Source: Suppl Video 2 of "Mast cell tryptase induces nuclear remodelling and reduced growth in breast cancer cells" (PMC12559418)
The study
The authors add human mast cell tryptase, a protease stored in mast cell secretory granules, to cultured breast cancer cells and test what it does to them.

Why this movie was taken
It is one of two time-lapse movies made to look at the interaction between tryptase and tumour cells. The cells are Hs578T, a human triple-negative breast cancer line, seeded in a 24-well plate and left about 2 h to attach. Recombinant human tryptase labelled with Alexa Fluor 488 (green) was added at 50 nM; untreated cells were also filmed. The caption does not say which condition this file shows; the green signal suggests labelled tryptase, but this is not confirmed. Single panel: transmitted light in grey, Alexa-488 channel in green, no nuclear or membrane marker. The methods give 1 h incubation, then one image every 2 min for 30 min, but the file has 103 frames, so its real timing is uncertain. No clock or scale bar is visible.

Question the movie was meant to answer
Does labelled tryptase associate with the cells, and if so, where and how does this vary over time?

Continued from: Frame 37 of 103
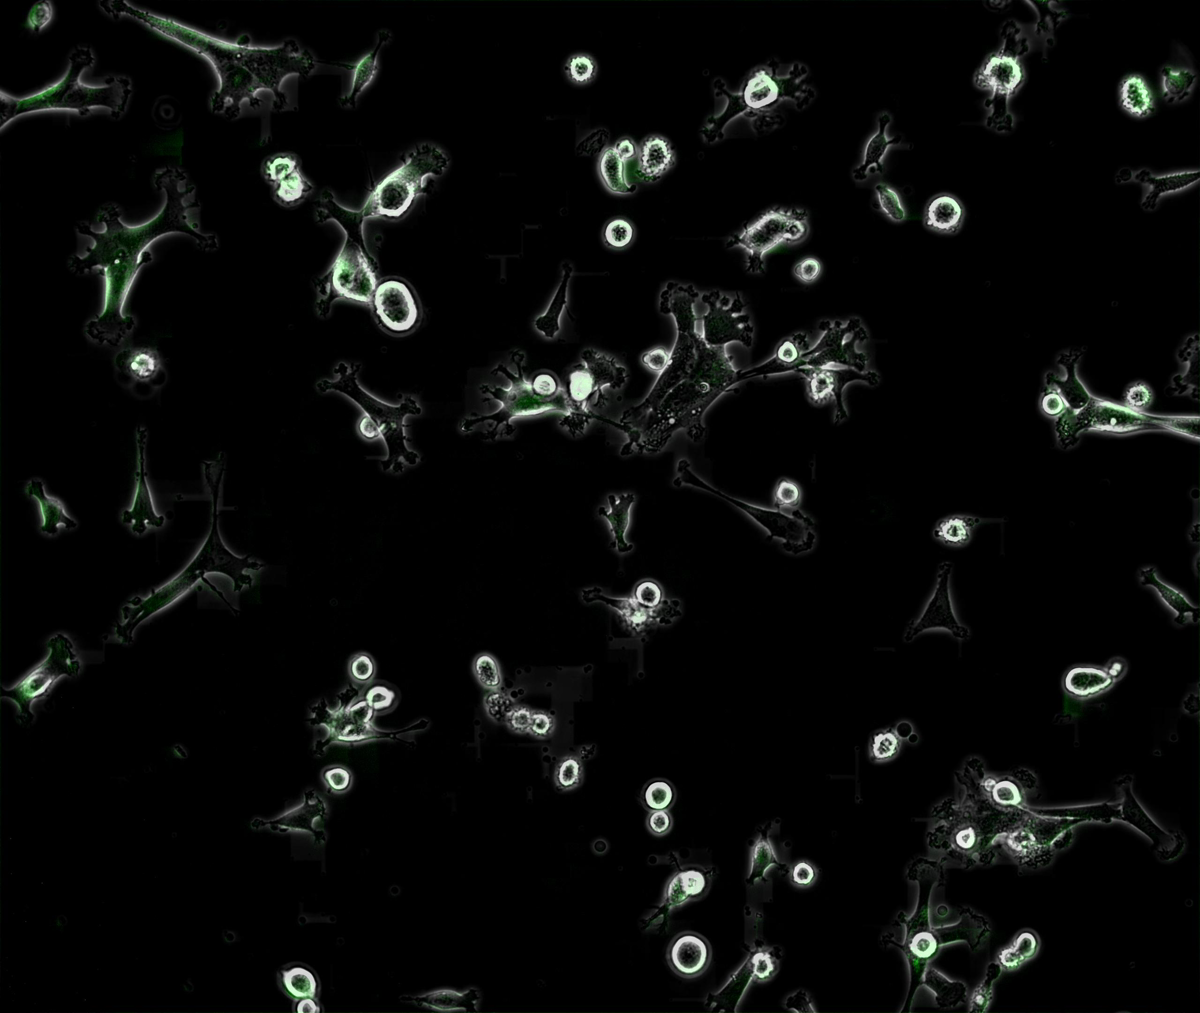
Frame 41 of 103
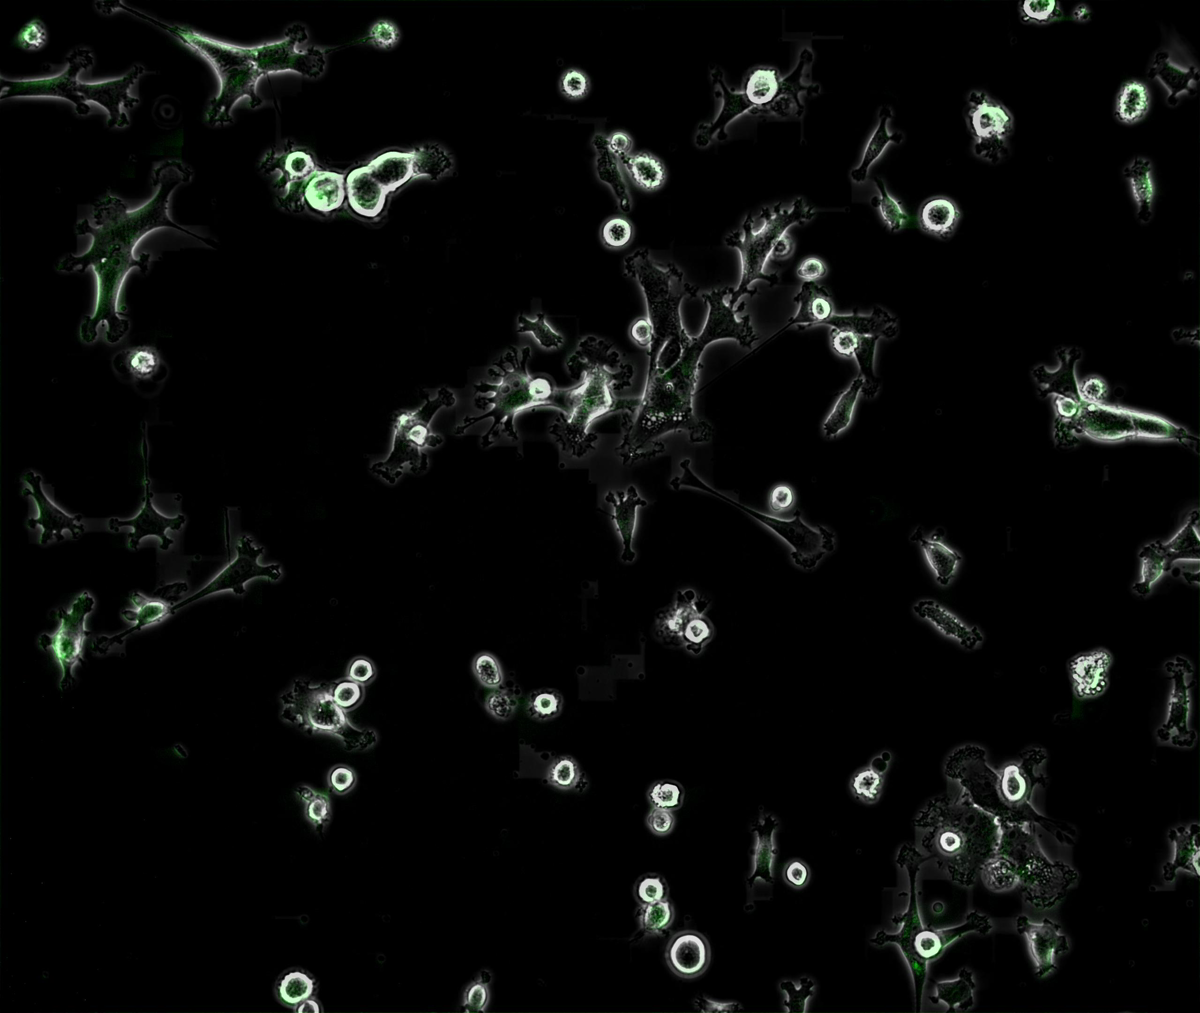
Contraction is winning locally over adhesion. The upper-left group draws together: its lower spread cell narrows, loses its lower foothold at frame 41 and is pulled up into a row of rounded cells, probably by actomyosin acting through contacts with neighbours. At lower right, the long process stretches thin by frame 39 and is gone at frame 40, while the clump it came from spreads more broadly, so losing one adhesion does not stop protrusion elsewhere.

In the centre, the phase-bright cell in the chain flattens by frame 40 and keeps broad lamellae, while gaps open in the adjacent sheet. A right-hand oval cell turns knobbly at frame 38 and stays so, suggesting sustained blebbing, though death is unproven.

The candidate daughters touch as two equal spheres at frame 38, then one starts to flatten while the other stays round. The round one is clearly smaller than the earlier round cell, so this is not simply the old round-and-flat pair; asynchronous re-spreading of daughters fits, with the lost companion still unexplained.

If tryptase is present, its signal brightens again where the upper-left cells compact. Concentration can contribute, but signal is rising across the field as well; the lower-right spot also strengthens within its cell. Uptake remains unresolved.

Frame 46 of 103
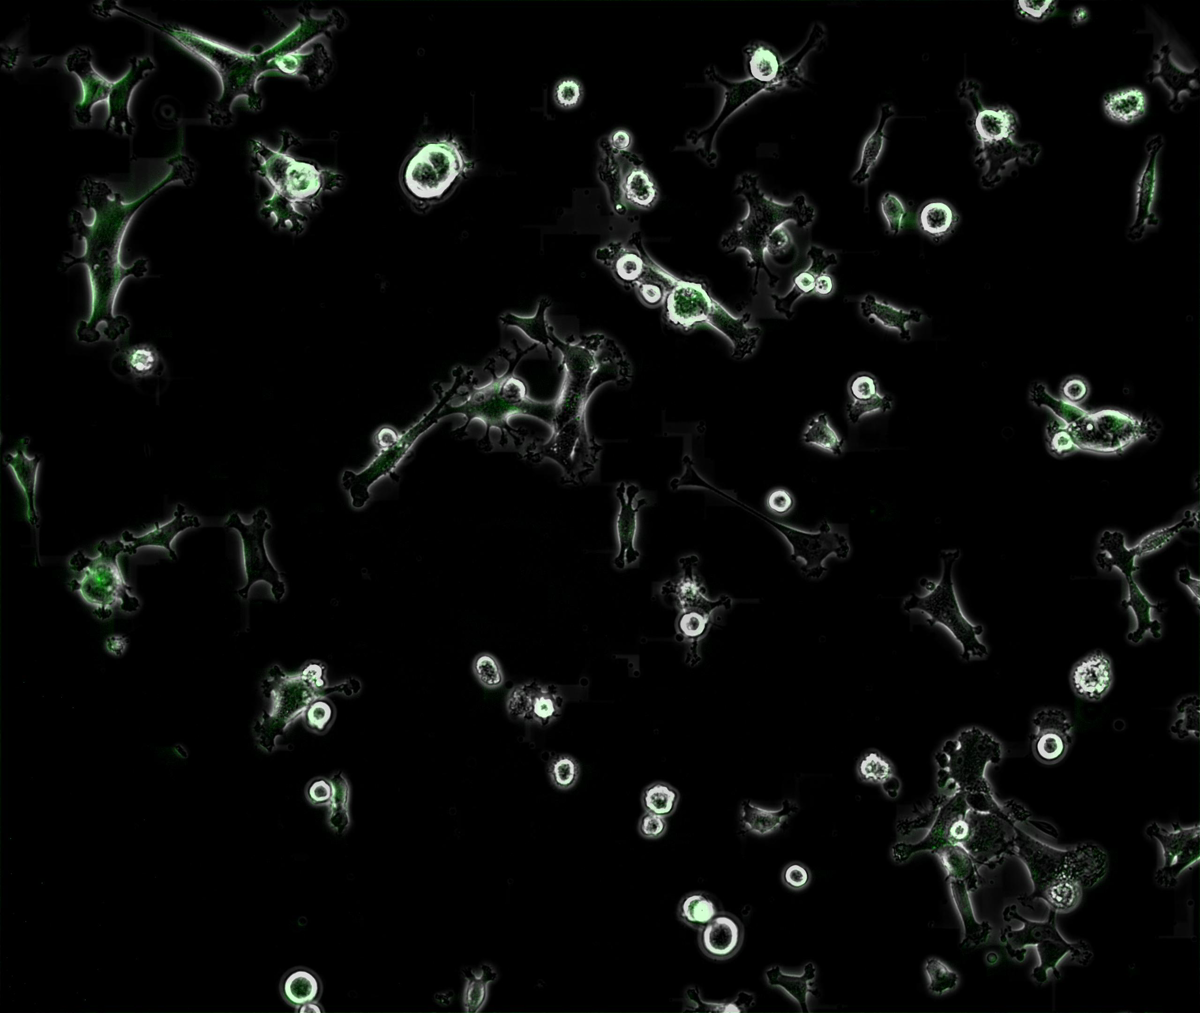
The central sheet loses its grip abruptly. Its lower and right-hand extensions release between frames 41 and 42, and the material gathers into a thick, round body between two remaining flat arms. Stored actomyosin tension recoiling as adhesions fail would fit this speed. The neighbouring stellate group stays spread, and the cell to its left elongates and meets it by frame 44, making a continuous chain. The failure is therefore local. At right, the long-tailed cell also shortens in one frame.

In the upper-left row, the two large rounded cells press together and their boundary becomes indistinct by frame 43. They separate from their partner by frame 45 as one oval with two internal lobes. Tight stacking, engulfment or fusion could explain this. The partner side re-spreads.

If tryptase is present, signal becomes more granular in the collapsed central body over frames 44–46, after the recoil, and brightens as the far-left cells compact. Concentration, surface blebs or vesicles could each contribute. The bright lower-right spot is carried along as its star-shaped cell loses its lower foothold at frame 42 and joins the group above, so it belongs to that cell rather than the plastic; surface and internal label still look alike.

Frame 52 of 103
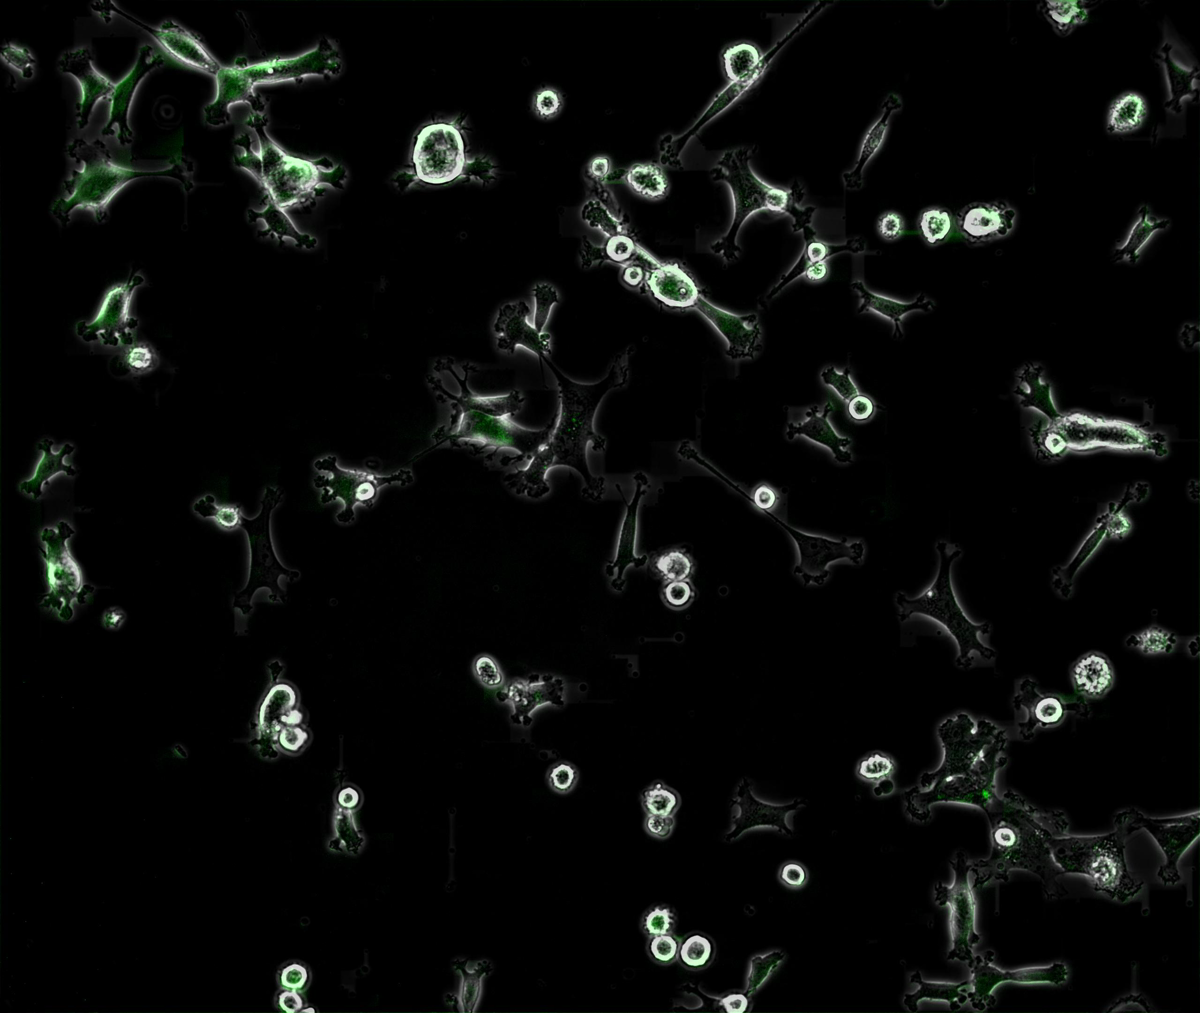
Tension is pulling Hs578T cells out of their groups while other cells re-spread. In the chain I described as continuous, the left-hand cell shortens over frames 48–50 and ends compact, joined to the stellate cell only by a thin strand. To its right, the thick cell relaxes into a broad, dim sheet with concave edges, so local release does not stop spreading next to it. The long far-left body thins and parts abruptly between frames 51 and 52 into two anchored cells. Overlapping neighbours separating is likelier than division, as no rounded stage precedes it. The lower-right clump also sheds elongated cells.

The oval with two internal lobes stays a single body and gains flat footholds on both sides by frame 52. That makes brief stacking less likely, but a flat cell underneath remains possible.

If tryptase is present, both far-left parts carry signal, consistent with partitioning of existing label. The recoiled central body keeps its granular signal, but uptake is unproven; streaks between cells may be image-processing residue.

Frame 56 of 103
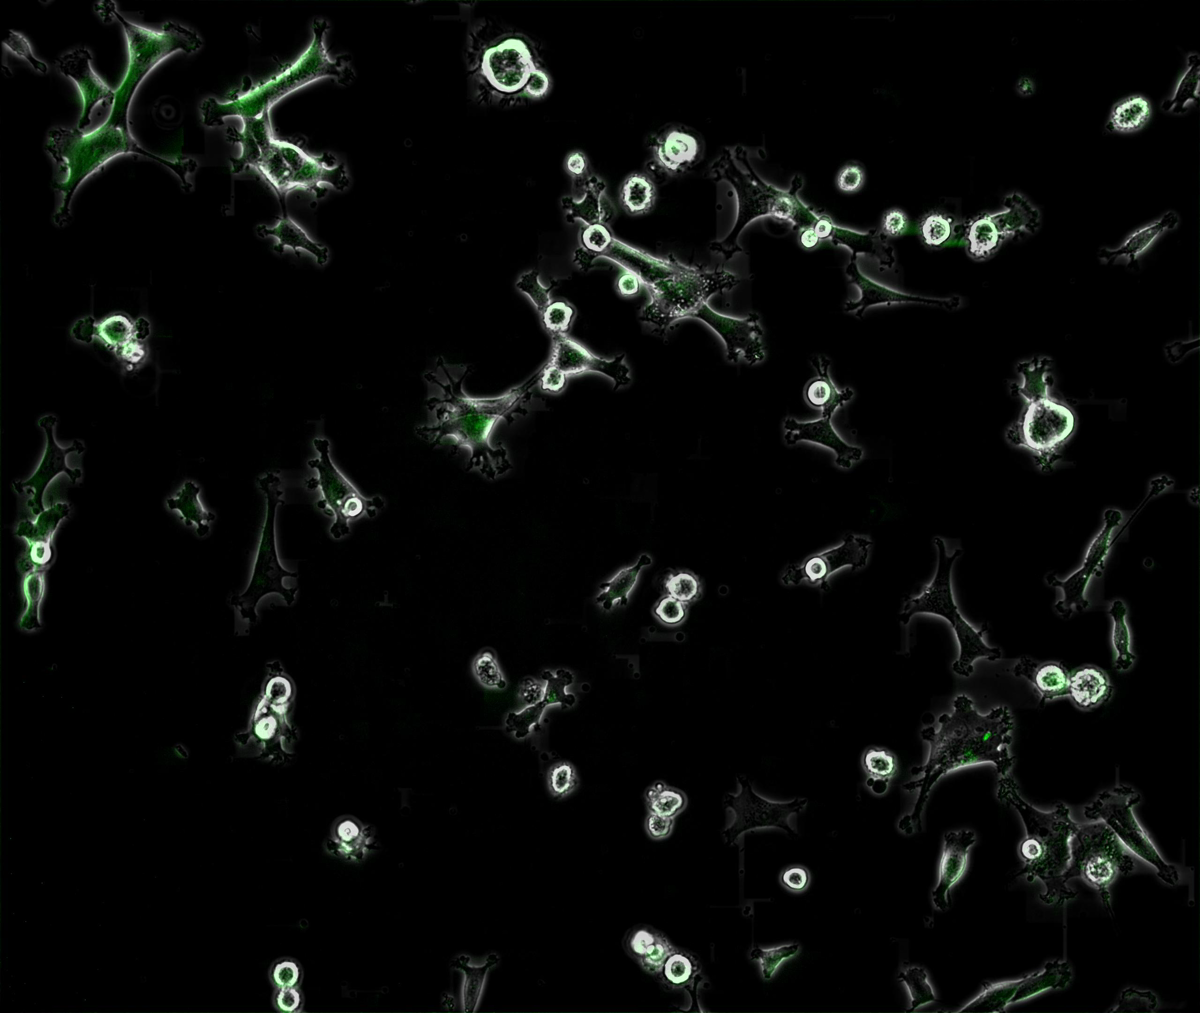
Hs578T cells are losing footholds faster than they rebuild them in several places. The bipolar cell right of centre collapses toward its lower end between frames 52 and 53, and the long spindle at the top shortens by frame 54, then rounds. The central sheet narrows and by frame 55 has recoiled into a taut triangle. Abrupt adhesion failure under actomyosin tension fits all three. The round cell riding on the bipolar cell is carried along, so it is attached to that cell.

The two-lobed oval detaches and moves away as a rounded body, leaving no flat cell behind, which weakens my idea of one underneath; engulfment or fusion remains possible. A small round neighbour comes to touch it by frame 56. A right-hand elongated cell also rounds up, while the bright chain cell spreads into a granular, ruffled body.

If tryptase is present, the bright Alexa 488 spot of the lower-right group, now about twice as intense as when it first appeared, jumps with its cell as that cell contracts between frames 53 and 54. It is on or in the cell, not on the plastic. Field-wide signal is now nearly four times its starting level, although cells still differ widely.

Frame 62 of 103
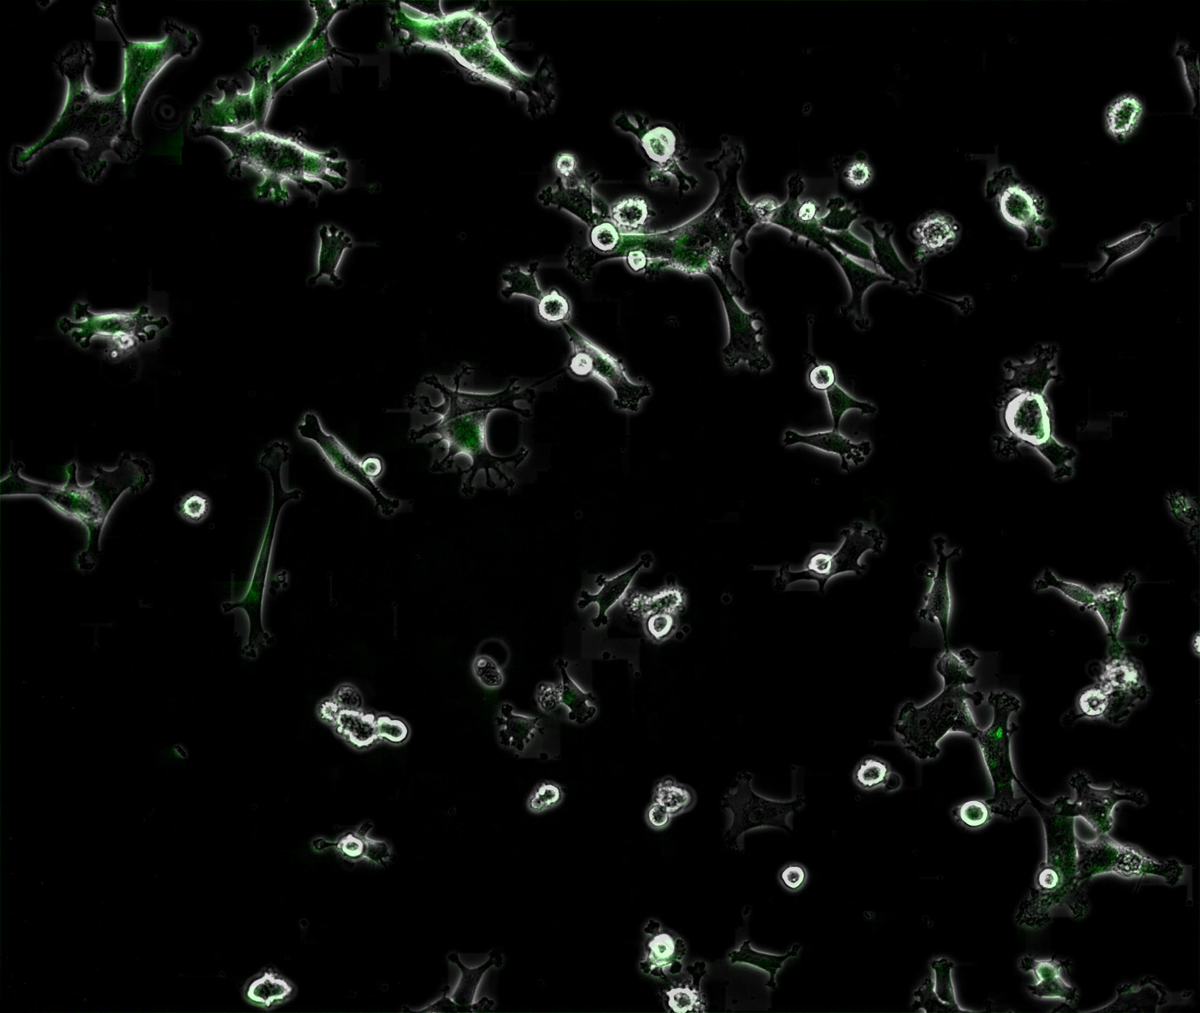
Some Hs578T cells recover their grip while others look increasingly damaged. The large rounded cell at the top, the former two-lobed oval, elongates and flattens over frames 57–59, so its rounding was reversible. It spreads as one outline with a separate rounded compartment inside, and the small neighbour that touched it is no longer distinct, which fits engulfment, fusion or close overlap. The chain cell meets its right-hand neighbour by about frame 58, and their shared edge becomes a concave arch, probably as contractile tension spreads across the contact. At far left, the small lower cell detaches and rounds while its partner broadens into a multi-armed cell.

Below the centre, a dim oval cell acquires a thin-walled clear balloon, and several round clumps turn knobbly. Ballooning often accompanies membrane failure in dying cells, but death is unproven without a viability marker, and tryptase need not be the cause.

If tryptase is present, the re-spread top cell stays clearly labelled, so thickness alone explains its signal poorly. The bright lower-right spot stays with its cell as that cell narrows and reaches toward the clump below, reinforcing cell association without distinguishing surface binding from uptake.

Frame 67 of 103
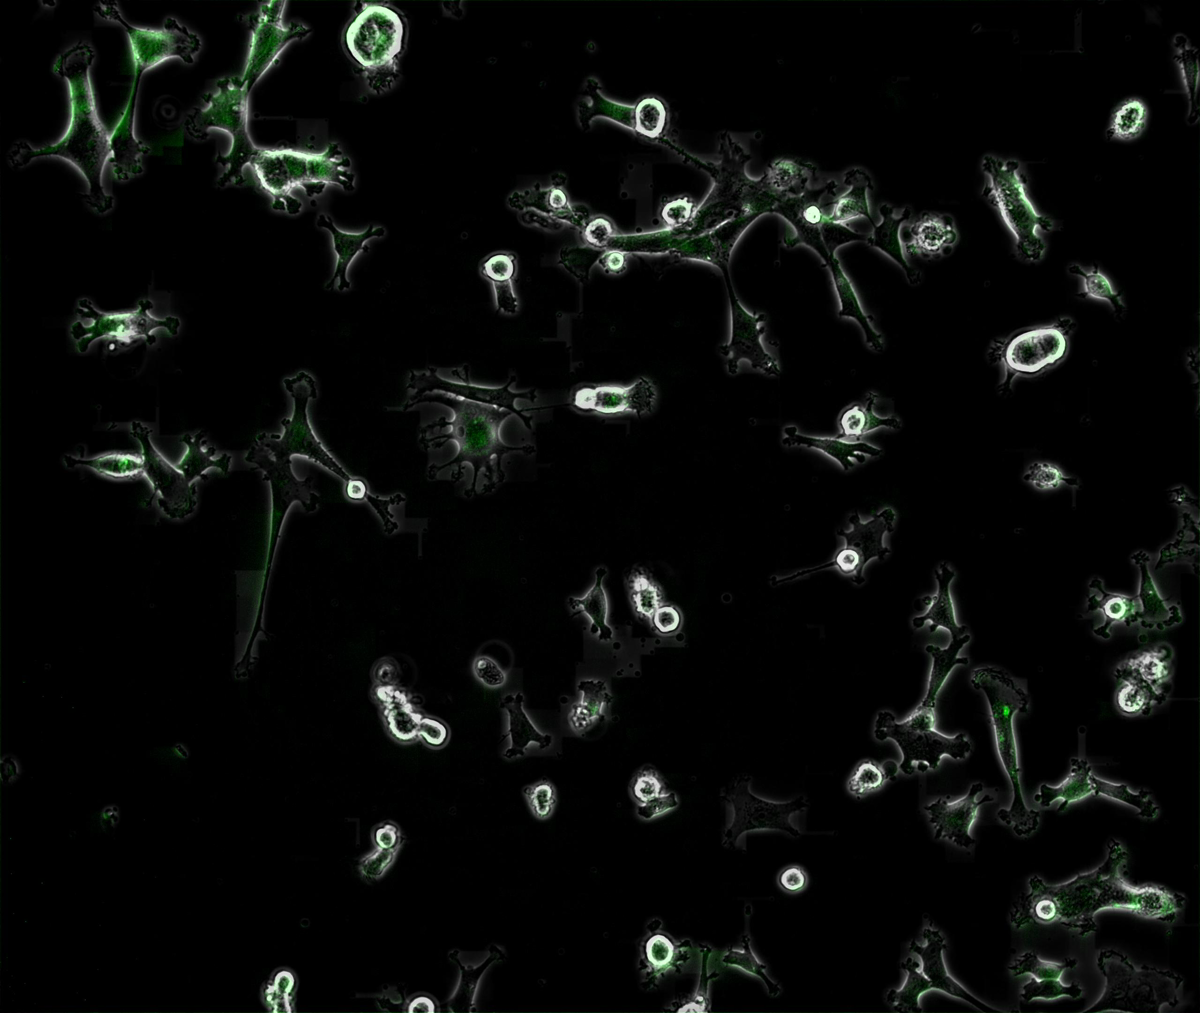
Contact between cells and loss of grip are both redrawing the population. The long spindle left of centre touches its bipolar neighbour by about frame 64, and by frame 67 they share a broad, three-armed junction. The central chain keeps its concave arch, while a right-hand member extends a long process downward by frame 66. Nearby, a spindle collapses into a compact body by frame 64, again suggesting adhesion failure under contractile tension.

The large top cell rounds again between frames 64 and 66, so its recovery was brief. Mitotic entry is possible. At right, the large round cell frees itself from its flat attachment by frame 66 and becomes an oval with banded contents. This could be mitosis, but no furrow appears. The ballooned cell neither moves nor recovers, which strengthens irreversible injury.

If tryptase is present, signal sits centrally in the stellate cell as it spreads and its gap closes by frame 64. Perinuclear vesicles or simply a thicker cell body could explain this. The bright lower-right spot again travels with its elongating cell.

